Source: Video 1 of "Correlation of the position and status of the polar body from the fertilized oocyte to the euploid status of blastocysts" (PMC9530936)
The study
The authors review time-lapse records of human embryos from patients having preimplantation genetic testing. They record the position (angle between the two) and shape of the polar bodies and compare these with the ploidy of the blastocyst, found by sequencing a trophectoderm biopsy.

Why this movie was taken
The file has no descriptive caption; the words "Second polar body extruding" are printed across the frames, so it appears to be an example of how polar bodies are observed. It shows one human oocyte in a culture well (printed "Well 8") after intracytoplasmic sperm injection (ICSI). Transmitted-light greyscale, no fluorescent marker, single panel. The EmbryoScope Plus system takes images every 10 min in seven focal planes; the file has more frames than that interval would give, so frames may be repeated or blended. The printed clock runs from 2.0 h to 7.3 h, probably counted from ICSI (not stated). No scale bar is visible.

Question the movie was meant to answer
Can polar body emission be followed in the time-lapse system, and when, where and in what form do polar bodies appear?

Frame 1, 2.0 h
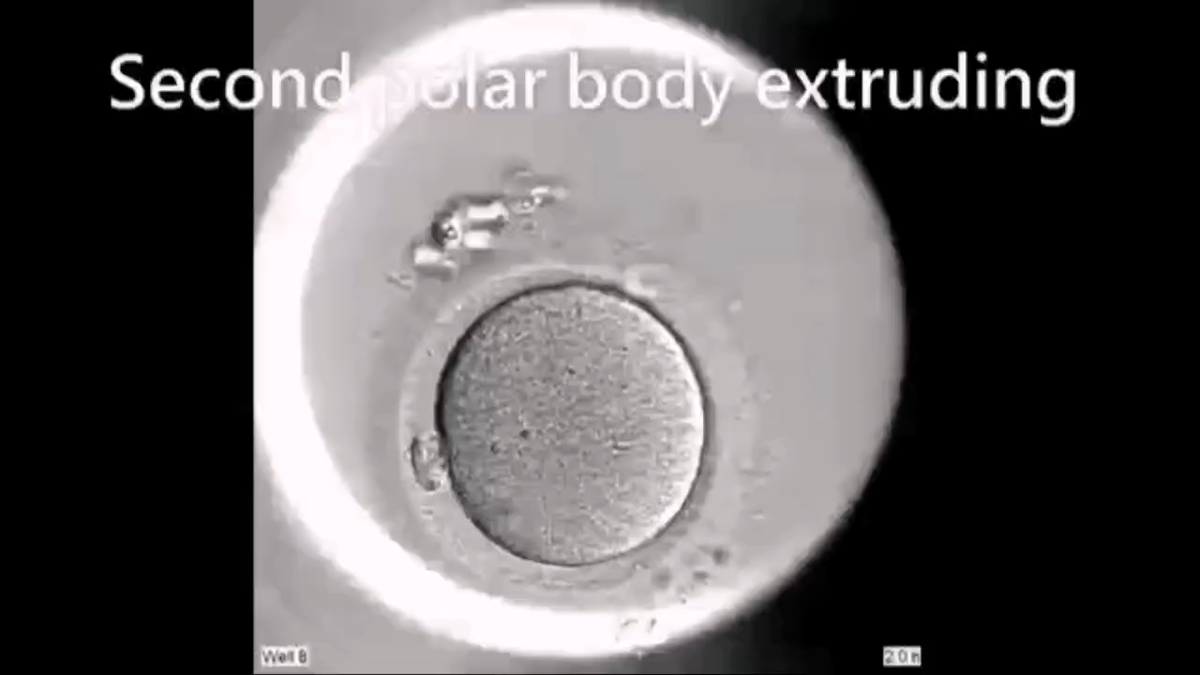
The cell here is a human oocyte sealed inside its zona pellucida, the glycoprotein coat that holds the polar bodies against it in the narrow perivitelline space. A mature oocyte waits in metaphase II, its spindle anchored beneath the cortex, usually near the first polar body, which carries the chromosomes discarded in meiosis I. From other work, PLCζ from the injected sperm sets off calcium oscillations that activate the APC/C. Cyclin B and securin are destroyed, sister chromatids separate, and a very asymmetric cytokinesis expels one set in a small second polar body while the egg keeps nearly all its cytoplasm. The movie follows when, where and in what form that body appears relative to the first.

At 2.0 h, probably counted from ICSI, the oocyte has not visibly completed meiosis II. Its outline is smooth and round, with no cortical bulge or furrow, and its evenly granular cytoplasm shows no pronuclei. A single small, lumpy body between oocyte and zona is most likely the first polar body; its uneven texture suggests it is degenerating or fragmenting. Activation may already be under way, but calcium, spindle and chromosomes are invisible without labels, so metaphase II and early anaphase II cannot be distinguished here.

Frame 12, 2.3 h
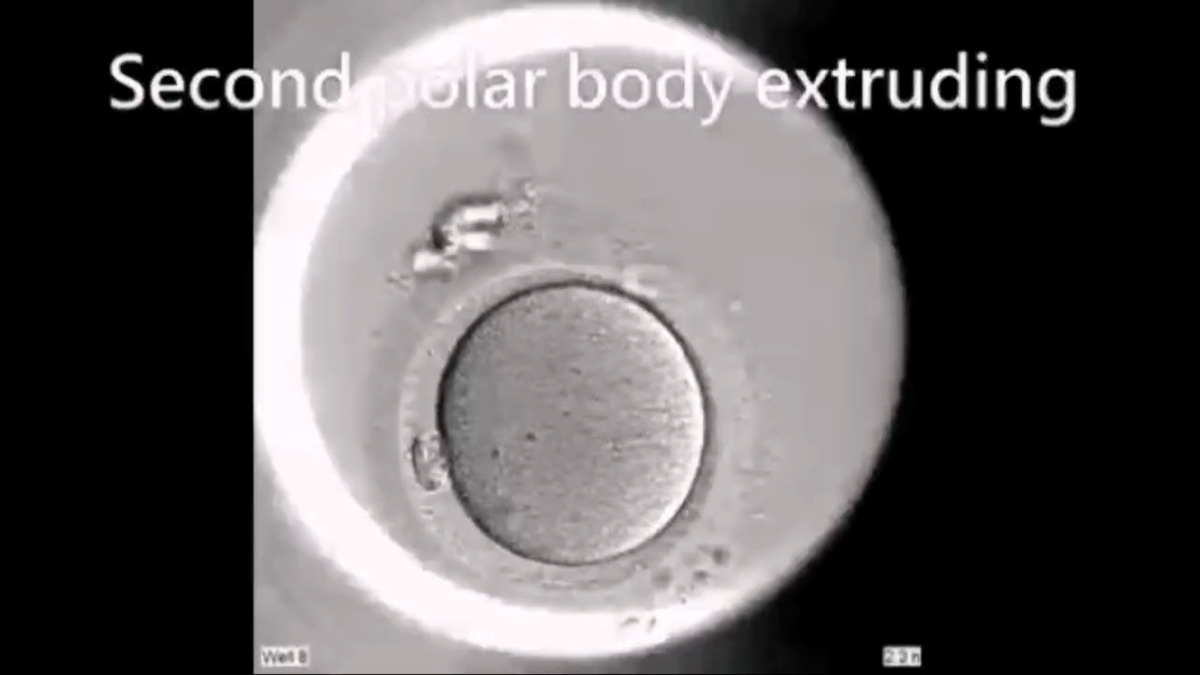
The oocyte shows no sign of meiotic exit by 2.3 h. Its cortex stays smooth and round, with no bulge or furrow, and the lumpy body presumed to be the first polar body keeps its place and shape in the perivitelline space. About 20 min on the clock, or roughly two imaging intervals, have therefore passed without visible cytokinesis.

This does not mean the egg is inactive. From other work, securin and cyclin B destruction and anaphase II precede the surface protrusion, so the chromosomes could already be separating beneath a quiet cortex; equally, the egg may still be in metaphase II. The finer grain seen in the cytoplasm at 2.0 h fades, but probably through video compression or blending, so I would not read it as organelle movement, and the "evenly granular" texture noted earlier carries little weight. The small dark inclusions barely move, which argues against large-scale cytoplasmic rearrangement in this plane.

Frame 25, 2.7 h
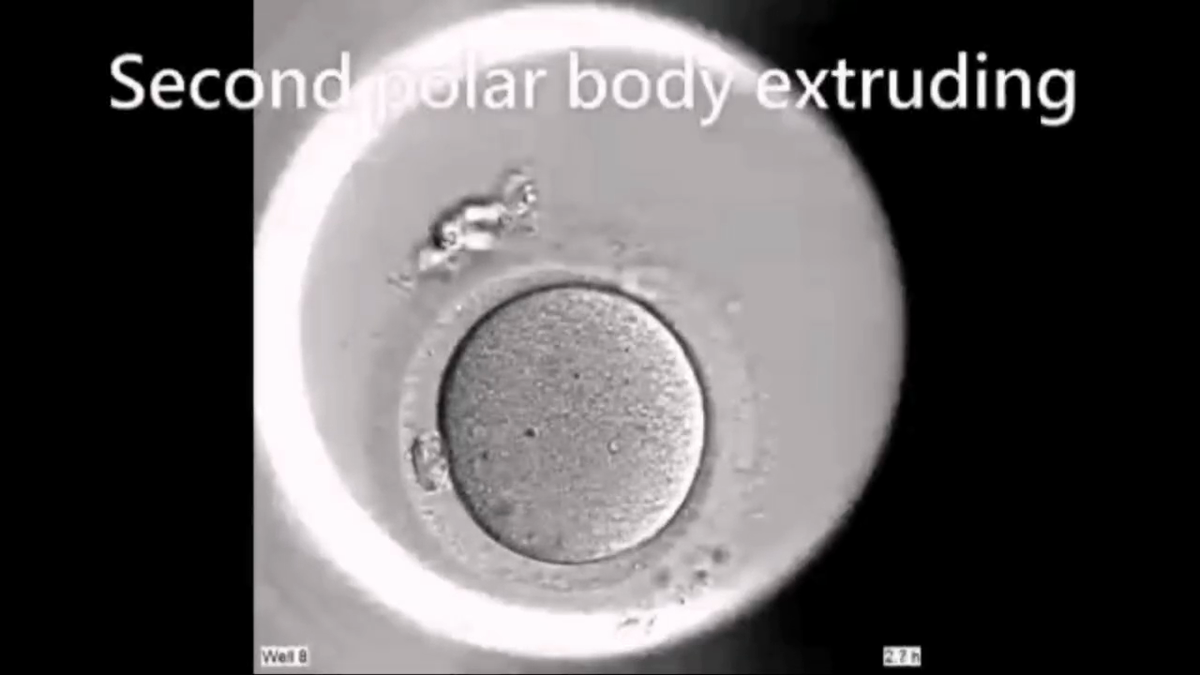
The oocyte still shows no sign of polar body emission at 2.7 h. Its cortex keeps a smooth outline, including beside the presumed first polar body, where the spindle would most often sit, and that body has neither moved nor visibly broken up further. Any anaphase II movement or build-up of cortical actomyosin is therefore not yet deforming the surface in this view, though a small bulge facing toward or away from the lens could be missed.

Inside, the largest dark inclusion holds its place, while a smaller one near the first polar body dims briefly and ends slightly closer to the cortex, and a tiny ring-shaped inclusion appears on the opposite side of the cytoplasm. These are probably small organelles or vesicles drifting through the focal plane; the ring is far too small to be a pronucleus. The fine grain has returned, which supports the earlier view that its fading came from compression.

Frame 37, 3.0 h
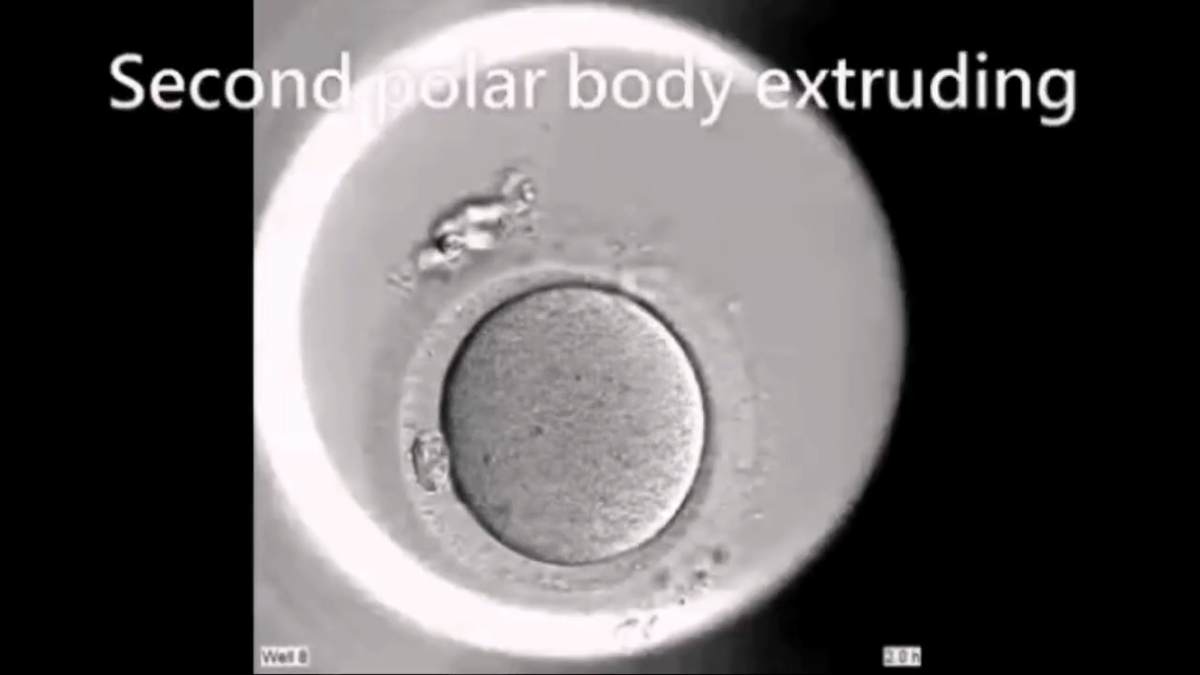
The oocyte may be starting its first local cortical change of meiotic exit, though no second polar body is visible at 3.0 h. From about 2.8 h the egg's edge beside the presumed first polar body is slightly flattened and kinked and has drawn in a little, while the opposite side holds its position. Late in the interval the largest dark inclusion moves toward the egg's centre, away from this cortex, by about 3% of the egg's diameter; a smaller one nearer that edge barely shifts.

In mouse eggs, two forces act on the cortex above the anaphase II spindle: the region over the chromatids protrudes, while the spindle midzone, through RhoA, draws in a furrow beside it [PMC3179692, PMC8448345]. Cytoplasm then streams away from this cortex toward the egg's centre, fastest as the furrow forms [PMC8448345]. An indentation with an inward-moving inclusion could be the human equivalent. The change is small, however, so slight egg rotation or pressure from the neighbouring polar body could also explain it. A bulge growing at this site would settle the matter. The tiny ring fades from view, consistent with a vesicle leaving focus.

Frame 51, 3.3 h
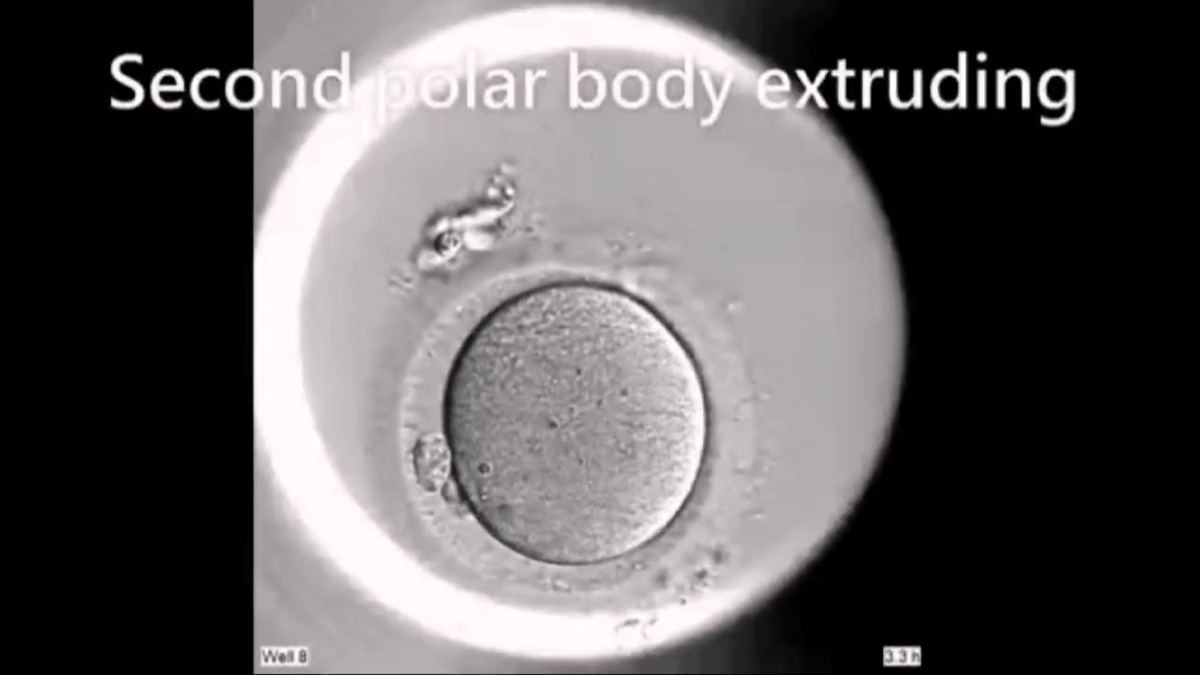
The oocyte is now most likely beginning to extrude its second polar body. A small, lightly granular bulge emerges from the cortex right beside the first polar body, at the site that looked flattened and kinked at 3.0 h. It is low and broad at 3.2 h and stands out clearly by 3.3 h, which favours early meiotic cytokinesis over egg rotation or pressure from the neighbouring body. If the clock counts from injection, this is typical: in human embryos later found euploid, the second polar body appeared at a median of 3.5 h [PMC11540439]. A fragment of the first polar body coming into focus remains possible until the bulge grows.

Underneath, anaphase II has probably delivered one chromatid set to this cortex. From other work, an actomyosin ring then constricts around the bulge, and an off-centre spindle keeps the lost volume small. No completed neck is visible, so I would not call it separated.

The largest dark inclusion moves a further 5-6% of the egg's diameter toward the centre, as expected if cytoplasm streams away from the extrusion site. The smaller one near the cortex now looks ring-like and lies slightly closer to the bulge, if it is the same inclusion, so any flow is not uniform.

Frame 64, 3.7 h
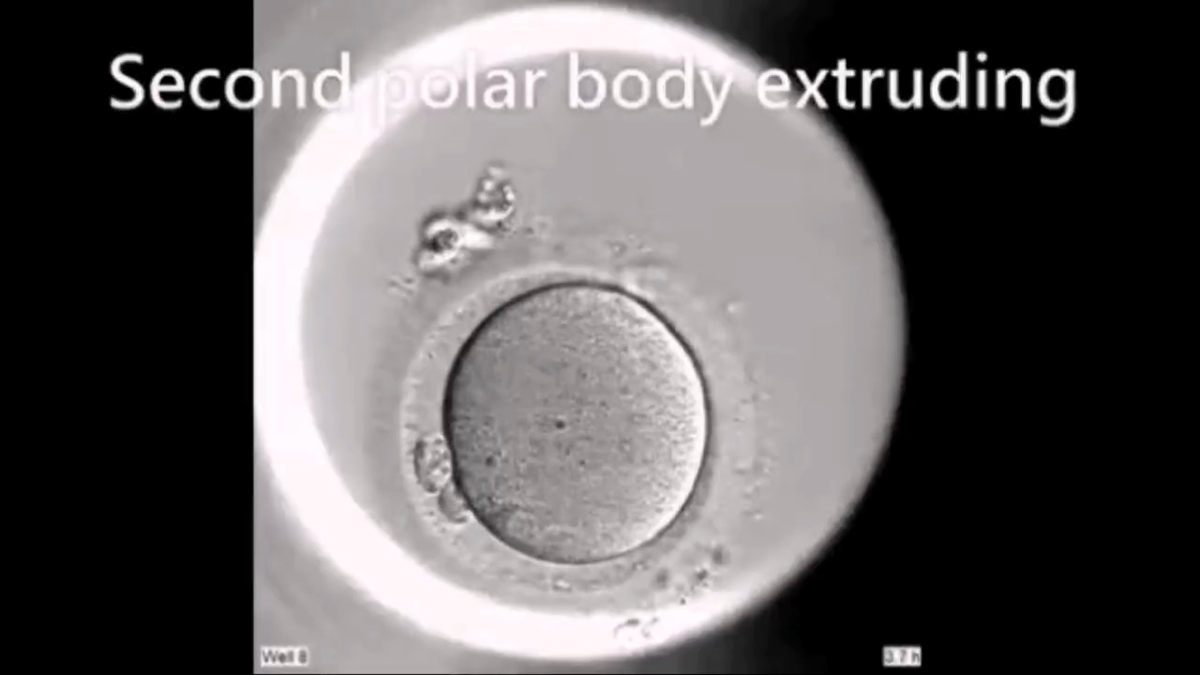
The oocyte is pushing out its second polar body: the bulge beside the first polar body grows into a rounded lobe. This strengthens the reading of meiotic cytokinesis over a first polar body fragment drifting into focus, since the older body barely changes. The lobe keeps growing through the interval, from standing about 6% of the egg's diameter above the surface at 3.3 h to about 9% at 3.7 h, so cytoplasm is still flowing into it.

From other work, contraction of the ring around the spindle midzone now narrows the neck while one chromatid set stays in the lobe. The egg's dark edge appears to run unbroken past the lobe's base, but overlap in projection could hide a cytoplasmic bridge, so separation remains unproven.

A dark, coarse patch of cytoplasm lies under the cortex just beyond the lobe. It was already there at 2.0 h and is only somewhat darker now, so it is not something the division left behind; it may be a cluster of organelles. The largest inclusion moves slightly further toward the centre. Most of its inward travel has coincided with the indentation and bulging of the cortex, which makes displacement or streaming of cytoplasm more plausible, though slight egg rotation could contribute.

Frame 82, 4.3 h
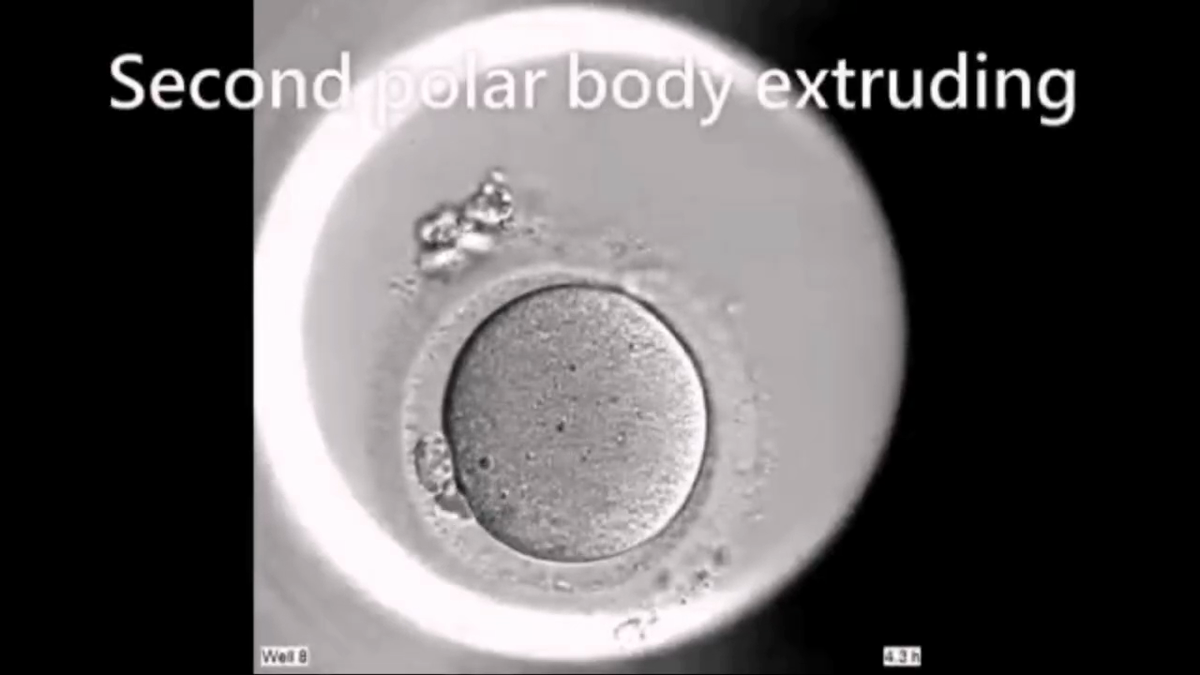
The oocyte has probably finished most of the second polar body's outgrowth. The lobe gains no clear size after 3.7 h and stays in its place beside the first polar body, as expected once cytokinesis is closing the neck. It is still rounded at 4.0 h, then by 4.2-4.3 h becomes darker, flatter and more wedge-shaped against the egg, with tiny bleb-like bodies in the gap between it and the first polar body. The first polar body barely changes over the same step, so a reshaping or tilt of the second is more likely than a focus change. Its cortical tension may be falling, or it may be squeezed between egg and zona. I still cannot tell whether a cytoplasmic bridge remains.

The dark, coarse patch beneath the neighbouring cortex persists throughout, so it does not behave like a spindle remnant dispersing after division. The largest inclusion has stopped moving inward and the one near the lobe lies slightly closer to the cortex, so the inward movement ended as the lobe stopped growing. That timing supports a link between the two. Several small inclusions become sharper, but no pronucleus is visible.

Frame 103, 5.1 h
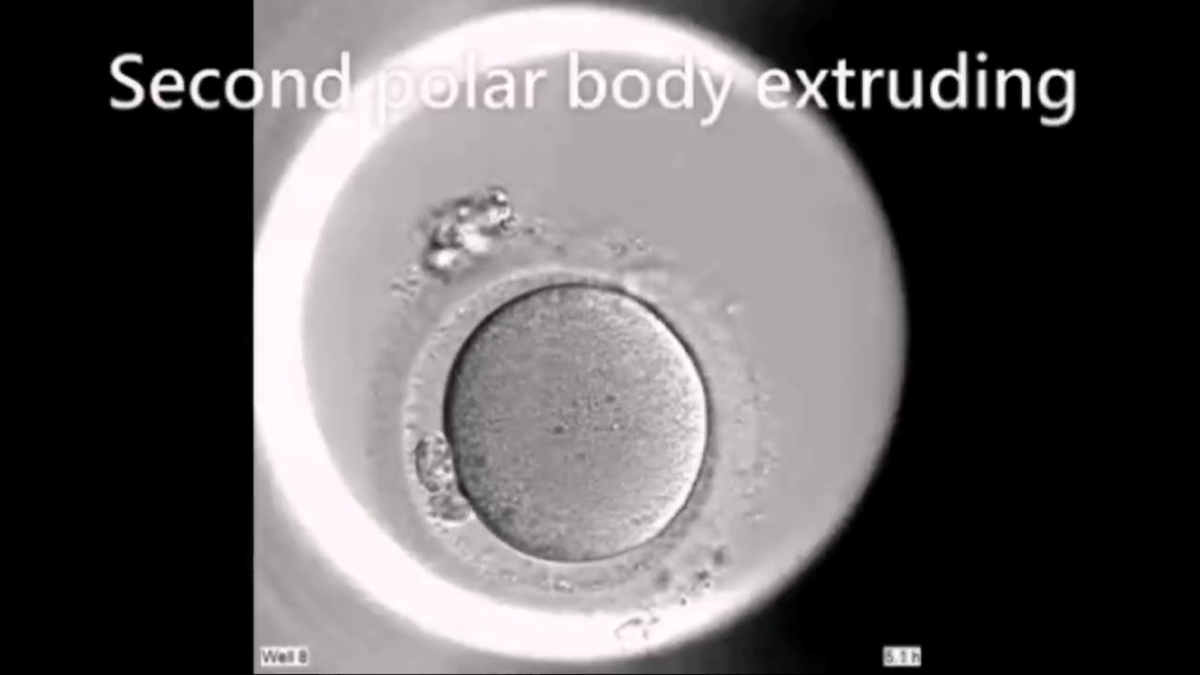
The second polar body is changing shape rather than settling. It stays wedge-shaped against the egg until about 4.7 h, then by 5.0-5.1 h becomes broader and more granular, with an uneven edge facing the first polar body and tiny bleb-like bodies between the two. The first polar body keeps its form, so much of this is probably real deformation of a small cell with a mobile cortex; its grain may be organelles carried out with the chromatids. Such behaviour is common: in human zygotes after ICSI, 43% of second polar bodies moved like amoebae and only 25% stayed round and still [PMC11989818]. A thin cytoplasmic bridge could still lie hidden at its base, so abscission remains unproven.

The dark, coarse patch under the cortex stays in place. The inclusion near the second polar body blurs and one on the far side from the polar bodies fades, while the central ones hold nearly still. The egg shows no strong directed flow and no pronucleus; from other work, pronuclei usually become visible a few hours after the second polar body emerges.

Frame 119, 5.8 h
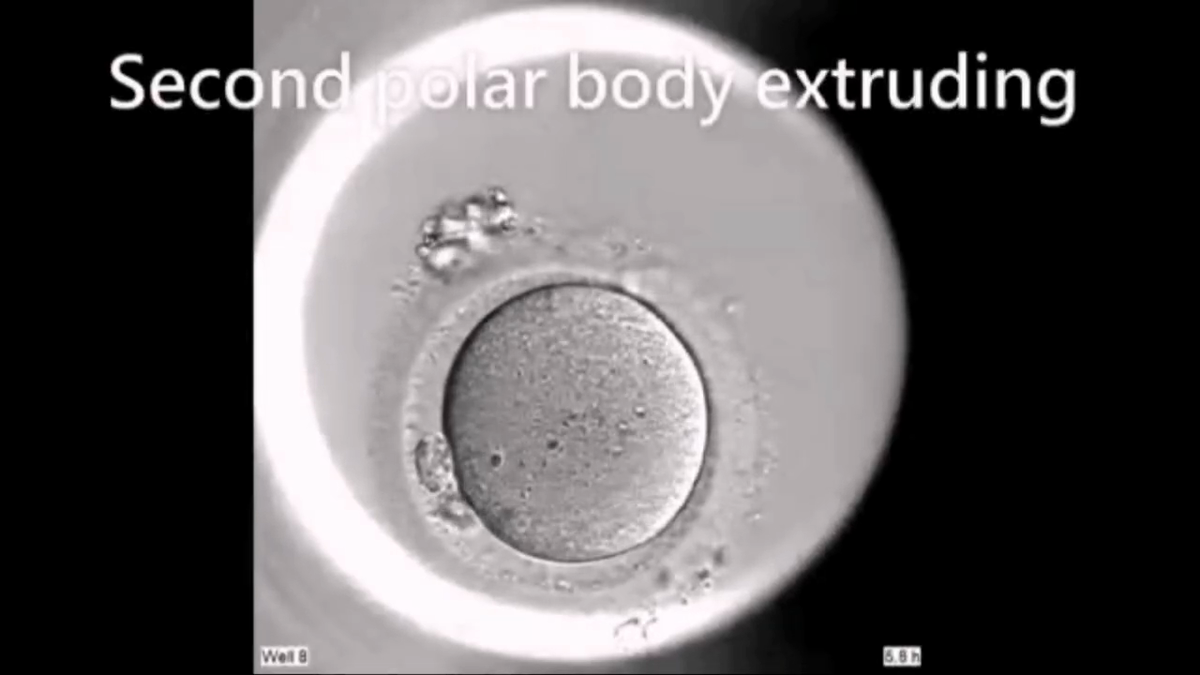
The second polar body stays where it emerged, beside the first, but its form is not yet stable. Around 5.5 h it looks lower and is stretched along the zona, and by 5.8 h its outline is irregular and lumpy. A small cell with little cortical tension could deform between egg and zona, or its surface could be blebbing. The first polar body keeps its shape, which favours real deformation, though debris outside the zona also changes at 5.8 h, so focus may account for part of this, and I would not call it fragmentation. Abscission remains unproven.

Inside the egg, cytoplasm begins to move again. The largest central inclusion, still since about 3.7 h, shifts by about 6% of the egg's diameter, mostly after 5.5 h, in the direction that runs from the first polar body toward the second. Slow cytoplasmic flow or a slight roll of the egg could do this. A dark inclusion facing the first polar body appears by about 5.5 h and is crisp and ring-like at 5.8 h; it lies a little deeper than the one that blurred earlier, so it may be a different one. Many small inclusions sharpen only at the end, which fits refocusing. The dark patch under the cortex does not move or fade. No pronucleus is visible.

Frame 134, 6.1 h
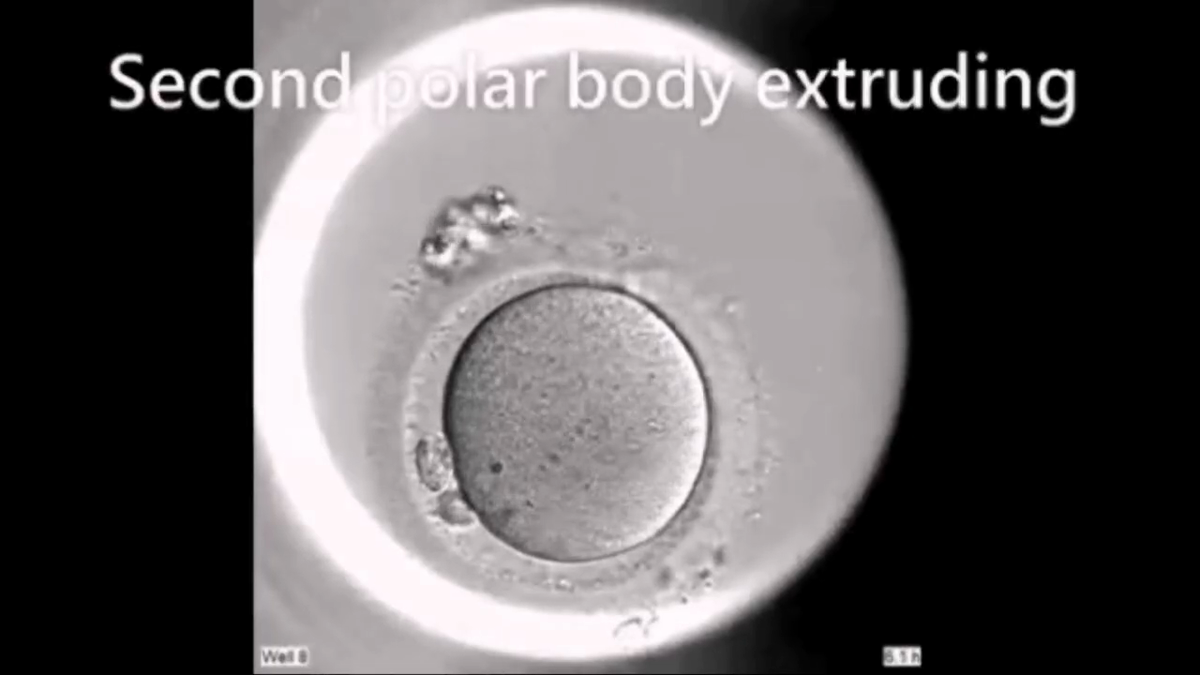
The second polar body regains a smoother outline by 6.1 h, still beside the first, so its lumpy form at 5.8 h was not lasting fragmentation. The change comes mainly around 6.0-6.1 h, while the first polar body barely alters, so the second probably rounds up as its cortical tension recovers. A tilt could look similar. A bridge to the egg still cannot be excluded.

Inside the egg, cytoplasm keeps moving in the direction that runs from the first polar body toward the second. The dark central inclusion travels by roughly 5% of the egg's diameter and dims without disappearing, and the grain of the central cytoplasm and of the side away from the polar bodies shifts the same way. The inclusion facing the first polar body moves about half as far, while the dark patch under the cortex and the nearby cytoplasm hardly move, and the egg's outline stays put. This difference between regions suits a slow internal flow, perhaps driven by cortical actomyosin, but the egg rolling slightly would also move structures at different depths by different amounts. No pronucleus can be seen.

